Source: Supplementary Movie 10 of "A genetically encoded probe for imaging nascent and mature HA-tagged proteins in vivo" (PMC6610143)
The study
The authors build a genetically encoded antibody fragment (scFv) meant to bind the short HA tag inside living cells, fuse it to fluorescent proteins (FB-GFP), and test it in cultured cells, neurons and zebrafish embryos.

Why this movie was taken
It is the test in a whole living animal. A one-cell zebrafish embryo was injected in the yolk with mRNAs for FB-GFP and for the target, histone H2B carrying four HA tags and mCherry (4×HA-mCh-H2B). A Cy5-labelled Fab against endogenous histone H3K9 acetylation was injected 5-10 min later as a positive control marking nuclei. Layout: top left FB-GFP, top right HA-mCh-H2B, bottom left Fab, all in grey; bottom right merge (FB-GFP green, H2B red, Fab blue). Confocal maximum projections of 20 planes, 5 µm apart, every 5 min at 28 °C; the printed clock runs from 5 to 80 min. Imaging began around the four- or eight-cell stage. Each panel is about 424 µm wide.

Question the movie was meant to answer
Where is the FB-GFP signal in the embryo's cells over time, and how does it compare with the HA-tagged histone and the Fab?

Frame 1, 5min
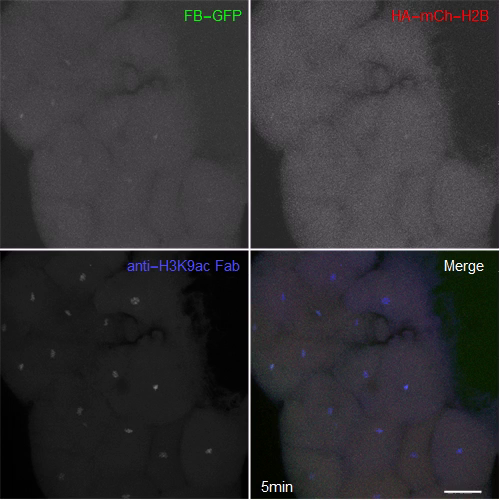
The blastomeres of this early zebrafish embryo are large cells partly separated by cleavage furrows. In zebrafish generally, these first divisions are rapid, near-synchronous cycles of about 15 minutes, with little growth and almost no zygotic transcription, so maternal stores supply the proteins. The injected mRNAs must therefore be translated in the shared early cytoplasm. Newly made HA-mCh-H2B should enter nuclei and join chromatin, and FB-GFP, if it binds HA in a living animal, should accumulate there with it. The Fab arrives as finished protein and binds acetylated endogenous H3, so it needs no translation.

At 5 min the Fab already marks a small, bright chromatin mass in most visible cells. Most masses are compact, irregular or bar-like, about 10 µm across inside cells roughly 100 µm wide, which suggests that many cells are in mitosis, although a projection cannot fix the phase. The fifteen or so masses suggest an embryo beyond eight cells. FB-GFP is faintly enriched on several masses, and HA-mCh-H2B is just detectable on the brightest of these. A companion embryo without HA tags (Supplementary Movie 11) shows no FB-GFP on chromatin marked by the same Fab, so these points are probably the first HA binding rather than Fab bleed-through. The haze in both channels cannot be read as unbound probe or free histone: the companion embryo has similar haze in its empty mCherry channel, so much of it is probably autofluorescence.

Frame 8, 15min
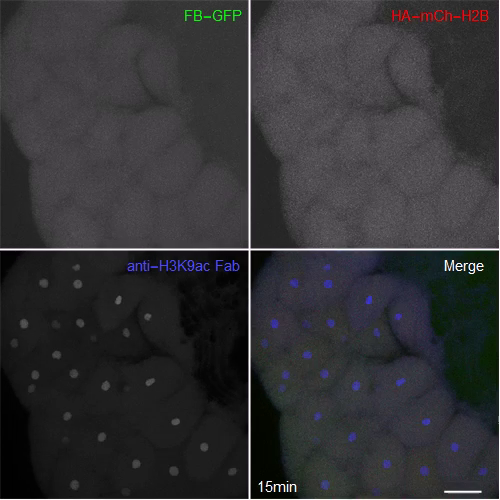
The blastomeres have finished a division and returned to interphase. In two large cells, one Fab-marked chromatin mass at 5 min became two separated masses at 10 min, as in anaphase or telophase. By 15 min each daughter set lies in its own cell with a furrow between them, which supports the earlier reading of mitosis. Most Fab-marked bodies are now larger, smoother and rounder, about 12-16 µm across and more numerous, as expected when chromosomes decondense inside re-formed nuclei. The Fab stays detectable on chromatin throughout, but each new nucleus holds over twice the total Fab signal of a mitotic mass, although it has only one daughter's DNA. Some Fab therefore probably leaves chromosomes in mitosis and re-enters the new nuclei.

FB-GFP and HA-mCh-H2B show no clear nuclear enrichment, so too little visible tagged histone has probably accumulated; slow mCherry maturation may also delay its signal. The faint FB-GFP points have faded although the nuclei remain Fab-bright, which again argues against simple bleed-through. Perhaps condensed chromosomes concentrated a trace of HA-bound probe that decondensation then diluted.

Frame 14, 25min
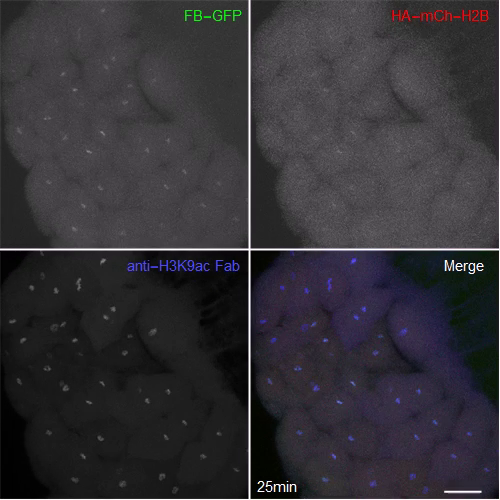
The blastomeres go through another mitosis, and FB-GFP now clearly marks their condensed chromosomes. By 20 min most rounded nuclei have become narrow Fab-marked bars, consistent with metaphase plates. By 25 min several of these have given two masses roughly 40 µm apart, as in late anaphase or telophase. With separating chromosomes also seen at 10 min, this fits the roughly 15-minute cleavage cycle. A few cells at one end of the sheet lag: they still have large, round nuclei at 20 min, and one has two closely spaced chromosome sets at 25 min. Synchrony is therefore already loosening.

FB-GFP appears on most plates and passes to both daughter sets. HA-mCh-H2B is raised on about three-quarters of the Fab-marked bodies, but it is weaker and harder to see against the stronger haze in its channel. The two signals vary together from mass to mass, so FB-GFP's apparent lead is partly a matter of visibility; up to four probes per histone and slow mCherry maturation could add to it. The lagging nuclei are Fab-bright but lack clear FB-GFP, and in the HA-free companion embryo condensed chromosomes stay free of FB-GFP, which argues against both bleed-through and non-specific binding to mitotic chromosomes. Compaction probably concentrates sparse HA-bound probe, though nuclear envelope breakdown may also improve its access.

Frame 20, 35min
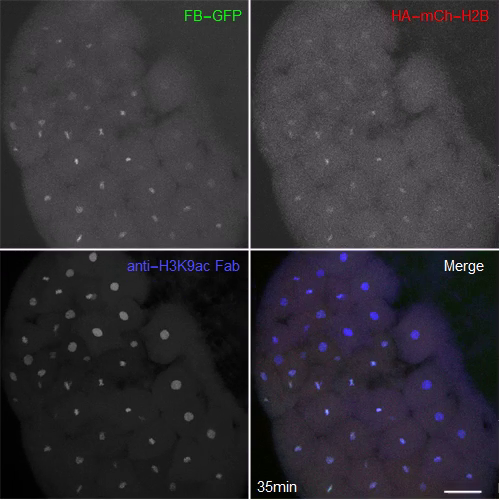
The blastomeres complete another cycle, and tagged histone now appears plainly on the same chromosomes as FB-GFP. The separated daughter sets swell into rounded, Fab-bright nuclei by 30 min, with FB-GFP only faintly enriched in some and HA-mCh-H2B barely detectable. By 35 min many cells again hold compact plates or irregular condensed masses, about 15 minutes after the metaphases at 20 min. FB-GFP is brighter on these than in the last mitosis, and three of its four brightest masses are also the three brightest for HA-mCh-H2B, as expected if more HA-histone has been made, incorporated and bound.

Several condensed masses toward the end that lagged in the last mitosis are Fab-bright but only weakly FB-GFP-positive, with little HA-mCh-H2B. Fab brightness therefore does not predict FB-GFP; perhaps those cells inherited less mRNA.

Cells along the yolk-side edge, and others at the lagging end, still have large interphase nuclei. The region beyond that edge glows more than the medium on the opposite side, as expected of yolk, so these are probably marginal blastomeres. Division is again staggered, with the same end late. In zebrafish generally, cleavage cycles become wave-like as synchrony loosens.

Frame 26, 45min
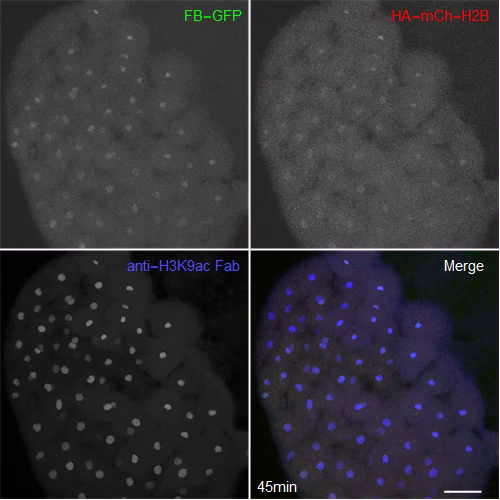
The blastomeres finish another division, and FB-GFP now remains visible in many of the interphase nuclei that form. By 40 min most cells hold condensed chromosomes or separating sets. The large cells along the yolk-side edge, still in interphase at 35 min, have also divided, and by 45 min the daughter masses in the cell bulging over the yolk are about 50 µm apart. Most Fab-marked masses are now rounded and more numerous. Many show modest FB-GFP enrichment, and many show faint HA-mCh-H2B, whereas neither was clear at 15 min. Tagged histone has probably accumulated enough to be detected even in decondensed chromatin.

A few late cells near the yolk, at the lagging end, still hold compact plates that are bright for both FB-GFP and HA-mCh-H2B, so condensation still gives the strongest signal. Lagging cells that looked negative in interphase therefore probably already contained some tagged histone. Several other nuclei at that end, farther from the yolk, remain Fab-bright with almost no FB-GFP, consistent with uneven mRNA inheritance and against Fab bleed-through.

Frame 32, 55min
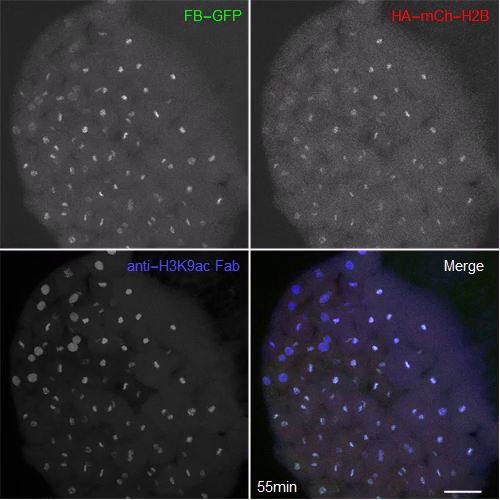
The blastomeres sweep through another mitosis, and nearly all condensed chromosomes now carry both FB-GFP and HA-mCh-H2B. At 50 min most nuclei were still large and round, with modest FB-GFP and faint HA-mCh-H2B, while a patch of cells at the early-dividing end already held bright plates. By 55 min mitosis has spread through most of the cell sheet, including some closely paired sets that suggest anaphase, while a group of late-dividing cells away from the yolk remains in interphase. The stagger seen at 20 and 35 min has become a clear wave from the same end. The cycle is still near 15 minutes in the early cells but closer to 20 in the late ones. The scalloped yolk-side edge also smooths as its cells enter mitosis.

The two HA-linked signals rise together within 5 minutes, probably mainly by compaction: FB-GFP becomes about twice as concentrated, yet its total per chromatin mass hardly changes. The Fab behaves differently. Its total on condensed masses is only about a third of that in waiting nuclei, so some Fab probably leaves mitotic chromatin. Mammalian cells lose much of their H3K9ac in mitosis (PMC9389593). The lagging nuclei are Fab-bright but poor in FB-GFP, so the probe is not simply reporting H3K9ac or DNA. A few late plates remain weak in FB-GFP, consistent with uneven mRNA inheritance.

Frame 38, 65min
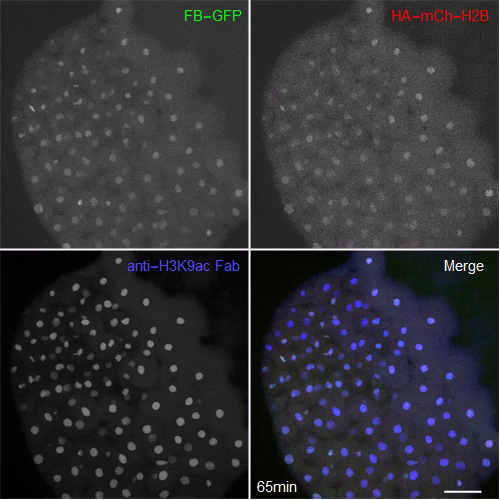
The blastomeres leave mitosis in the same wave that carried them in, and their new nuclei keep both HA-linked signals. At 60 min the early-dividing cells, which condensed first, already have rounded nuclei, while many late-dividing cells still hold plates or paired anaphase sets. By 65 min nearly the whole sheet is in interphase, with more nuclei and only a few late condensed figures.

HA-mCh-H2B is now distinct in many interphase nuclei, especially in the large cells along the yolk-side edge, where FB-GFP marks the same nuclei. Continued synthesis and mCherry maturation probably explain this gain. The cytoplasmic FB-GFP haze is unchanged since 5 min, so it does not show how much probe is unbound; in the HA-free companion embryo the haze rises steadily, as expected when the probe has no target to collect it.

As chromosomes decondense, FB-GFP falls by nearly half from its mitotic peak while HA-mCh-H2B falls only slightly. Dilution explains part of this, and perhaps re-formed nuclear envelopes also limit the probe's access. The Fab brightens over the same minutes, supporting the idea that some leaves mitotic chromatin and returns, perhaps because K9 acetylation or Fab access changes. Several nuclei at the late-dividing end, away from the yolk, remain Fab-bright but FB-GFP-poor after dividing, as unevenly inherited mRNA would predict.

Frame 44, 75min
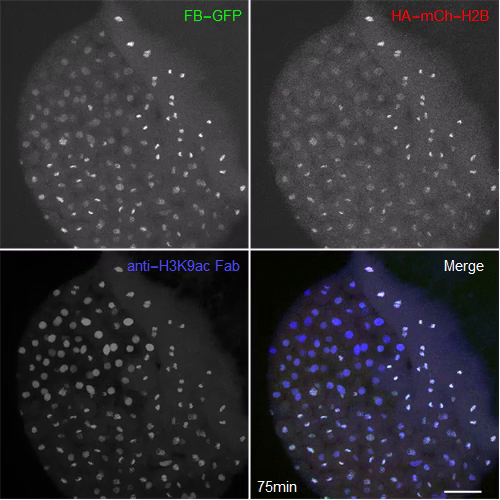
The blastomeres enter their next mitosis as a wave, leaving a clear divide between dividing and waiting cells. Cells at the early-dividing end form plates by 70 min, while late nuclei stay round and many enlarge. By 75 min condensation has spread along the yolk-side edge, where there are plates and many closely paired sets suggesting anaphase; late-dividing cells away from the yolk remain mostly in interphase. The first plates of the previous wave appeared at 50 min, so the cycle may be lengthening towards 20 minutes, but 5-minute sampling makes this tentative.

FB-GFP and HA-mCh-H2B brighten together on the condensed chromosomes, while the Fab dims there yet stays strong in waiting nuclei. This repeats the earlier contrast and supports HA-dependent binding. Many of the late nuclei now show weak FB-GFP and faint HA-mCh-H2B, so they probably inherited less mRNA rather than none.

The scalloped yolk-side edge is now a smooth band with no clear furrows around its chromosomes. The same edge smoothed at 55 min, in the previous mitosis, and became scalloped again afterwards, so this is probably the mitotic relaxation of incompletely divided marginal cells rather than the start of the yolk syncytial layer.

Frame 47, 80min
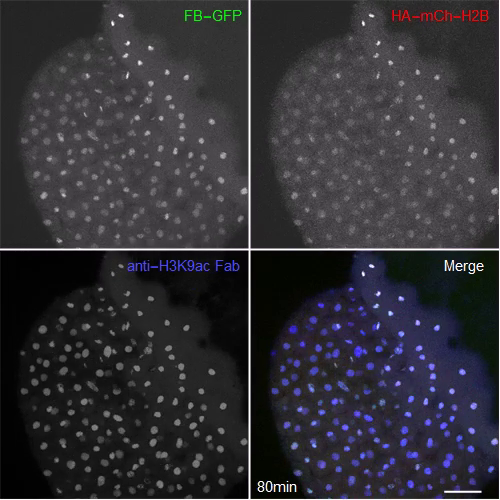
The early-dividing and yolk-side blastomeres leave mitosis while its wave moves into the late-dividing cells. Plates and paired sets have become rounded nuclei across the early end of the sheet and much of the yolk-side edge. At the late end of that edge, the single plate has split into two separated sets. Narrow plates and irregular condensed masses now lie among the late nuclei, many of which are still round and waiting. The yolk-side edge is scalloped again as its cells re-form furrows.

In the new nuclei the Fab brightens as FB-GFP and HA-mCh-H2B fall from their mitotic peaks, repeating the earlier contrast, but both HA-linked signals stay clearly nuclear. In interphase nuclei along the yolk-side edge both are about twice as strong as in late nuclei away from the yolk, whereas the Fab differs by less than a tenth, so depth or focus is unlikely to cause the gradient. FB-GFP enrichment has grown from a few faint mitotic points to nearly every nucleus as tagged histone accumulated, whereas the Fab marked nuclei from the start. The companion embryo without HA tags makes FB-GFP yet shows no clear nuclear enrichment over the same 80 minutes. Together these support HA-dependent binding in the living embryo.

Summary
The blastomeres of this embryo cycle rapidly while translating injected mRNAs. New HA-mCh-H2B joins chromatin, and FB-GFP that binds its HA tags accumulates there too. At 5 min the Fab, injected as protein, already marks chromatin, while FB-GFP and HA-mCh-H2B give only faint points on some condensed masses. FB-GFP becomes clear on condensed chromosomes at 20-25 min, with weaker HA-mCh-H2B on many of them. By 35 min the brightest plates carry both, by 45 min FB-GFP persists in many interphase nuclei, and by 65 min HA-mCh-H2B is distinct in many of them.

Both HA-linked signals rise as chromosomes condense and fall as nuclei re-form. Total FB-GFP per chromatin mass changes little from 50 to 55 min, so compaction explains most of that swing, on top of a slower gain from synthesis, incorporation and mCherry maturation. Divisions recur about every 15 minutes, perhaps slowing towards 20. One end of the sheet already lags at 20 min; by 50-80 min this has become a clear wave. Visible Fab-marked bodies multiply from about 15 to about 150. By 80 min FB-GFP is enriched in nearly all of them, though unevenly.

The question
FB-GFP accumulates first on condensed chromosomes (faintly at 5-10 min, clearly at 20-25 min), then in interphase nuclei (45-80 min). Its cytoplasmic haze stays constant and is probably largely autofluorescence, so the movie does not show a shift of probe out of the cytoplasm. From 20 min FB-GFP matches HA-mCh-H2B in place and relative brightness, clearly so from 35 min. On condensed chromosomes the two keep a fairly steady ratio, so FB-GFP's apparent early lead is partly the poorer visibility of HA-mCh-H2B against its haze. The Fab marks nuclei throughout, including many poor in FB-GFP, and is reduced on mitotic chromosomes where FB-GFP peaks. This argues against bleed-through and general chromatin binding. This movie alone has no HA-free embryo, but the companion Supplementary Movie 11 does: there FB-GFP haze rises while Fab-marked nuclei and mitotic chromosomes show no clear FB-GFP enrichment. Together the movies answer both localisation and HA dependence well, with one embryo of each kind shown.

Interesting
First, nuclei along the yolk-side edge become richest in both HA-linked signals (65-80 min), about twice as bright at 80 min as late-dividing nuclei away from the yolk, although their Fab signals are nearly equal. Marginal blastomeres are known to stay open to the yolk for several cycles, so yolk-injected mRNA may keep reaching them. Their cytoplasm is also brighter for the yolk-injected Fab, which fits, though thicker cytoplasm could look similar. The pattern is clear; the cause is a guess. Co-injecting dextran and imaging the mRNA in whole embryos would test it.

Second, the Fab falls on mitotic chromosomes and returns in new nuclei, from the first division onward, as the HA signals do the reverse. A separate zebrafish study also reports weak Fab enrichment on mitotic chromosomes (PMC6803375), and HeLa cells lose much of their H3K9ac in mitosis (PMC9389593). Real deacetylation is therefore plausible, but lost access or loss of free nuclear Fab is not excluded; staging fixed embryos for H3K9ac and comparing a Fab against another histone mark would help.

Third, mitosis starts repeatedly at one end and reaches the other later (20-80 min), and the lag grows. Either a travelling signal or independent, graded cell clocks could explain this. A study of fixed zebrafish embryos describes coherent mitotic pseudo-waves in cycles 8 and 9 that become disordered later (PMC13680386). The wave is convincing, its cause unknown; faster imaging with a Cdk1 sensor and local mitotic delay would discriminate.

